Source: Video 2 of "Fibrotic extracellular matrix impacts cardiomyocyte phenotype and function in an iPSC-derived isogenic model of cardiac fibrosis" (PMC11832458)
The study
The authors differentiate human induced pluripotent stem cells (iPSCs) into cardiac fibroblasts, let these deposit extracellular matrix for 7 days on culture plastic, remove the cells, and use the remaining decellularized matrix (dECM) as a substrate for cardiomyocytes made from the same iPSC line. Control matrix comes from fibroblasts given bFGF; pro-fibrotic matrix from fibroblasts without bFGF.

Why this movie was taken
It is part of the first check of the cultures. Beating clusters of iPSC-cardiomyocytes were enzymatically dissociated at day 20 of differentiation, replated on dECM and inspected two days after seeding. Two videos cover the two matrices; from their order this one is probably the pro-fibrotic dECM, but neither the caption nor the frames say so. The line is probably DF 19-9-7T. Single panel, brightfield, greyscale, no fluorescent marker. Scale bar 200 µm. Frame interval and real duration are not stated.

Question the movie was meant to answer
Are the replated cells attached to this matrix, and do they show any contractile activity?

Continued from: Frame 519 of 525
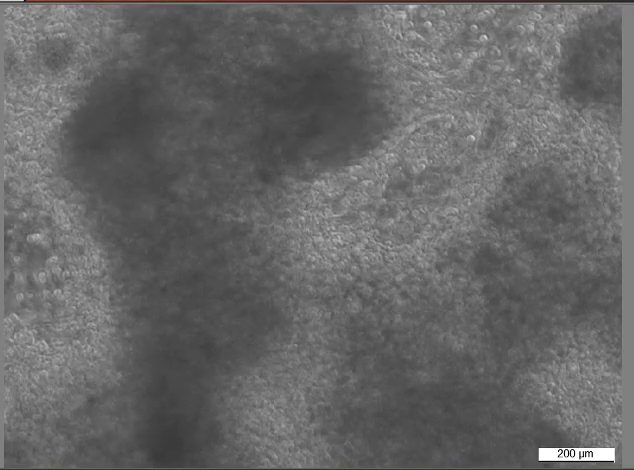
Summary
Human iPSC-cardiomyocytes, two days after dissociation and reseeding on fibroblast-made matrix, form a crowded layer joined to broad dark masses, probably multilayered tissue. In such cells generally, depolarisation raises calcium, myosin shortens the sarcomeres, and junctions and integrins pass the pull to neighbours and matrix.

The sheet contracts three times, starting near frames 128, 264 and 494. Each beat peaks about four to nine frames later, recoils quickly and ends in a slow tail. Typical tissue moves about 2 µm and the most mobile places 5–10 µm. The pattern is nearly identical each time: the ridge is drawn toward the large mass while the edge of a second mass moves the opposite way, so the thinner layer between them stretches by about 14 µm over 300 µm. Fine detail blurs during these episodes because the tissue is moving. Between beats the sheet is still. Intervals are about 136 and 230 frames, or 4.5 and 7.7 s at an assumed 30 frames per second; the real rate is not stated.

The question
Yes for contraction: the cells beat visibly, over most of the field and almost in unison. That shows working contraction and relaxation and fits electrical coupling, although voltage and calcium are not imaged and strong regions may drag weaker ones.

Attachment is well supported. The cells cover the field, drift by little more than a micrometre over the movie, and repeatedly take a stretch of several percent and spring back with no visible tear or detachment. Dense packing could still hold some cells, and the matrix is not visible.

The companion movie, probably the control matrix, shows five beats in 722 frames, also irregular, with peak displacements mostly similar to these. One short movie of each, with uncertain labels, cannot show a matrix effect.

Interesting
First, the thinner layer is pulled from both sides, and a bright round cell near the middle barely moves. The thick masses may hold more cardiomyocytes or better aligned myofibrils. I am confident of the tug of war but not of its cause. Troponin T and vimentin staining with traction force maps would help.

Second, the rhythm is irregular. Immature pacemaking, failed capture or a cool stage could each explain it, and three beats are few. Longer recordings at 37 °C on both matrices, with calcium imaging, would separate these.

Third, the first two beats seem to start around the second mass and the third beside the lower part of the large mass. Different pacemaker sites are a guess resting on about one frame of lead. Fast voltage imaging would test it and show whether the site predicts the interval.

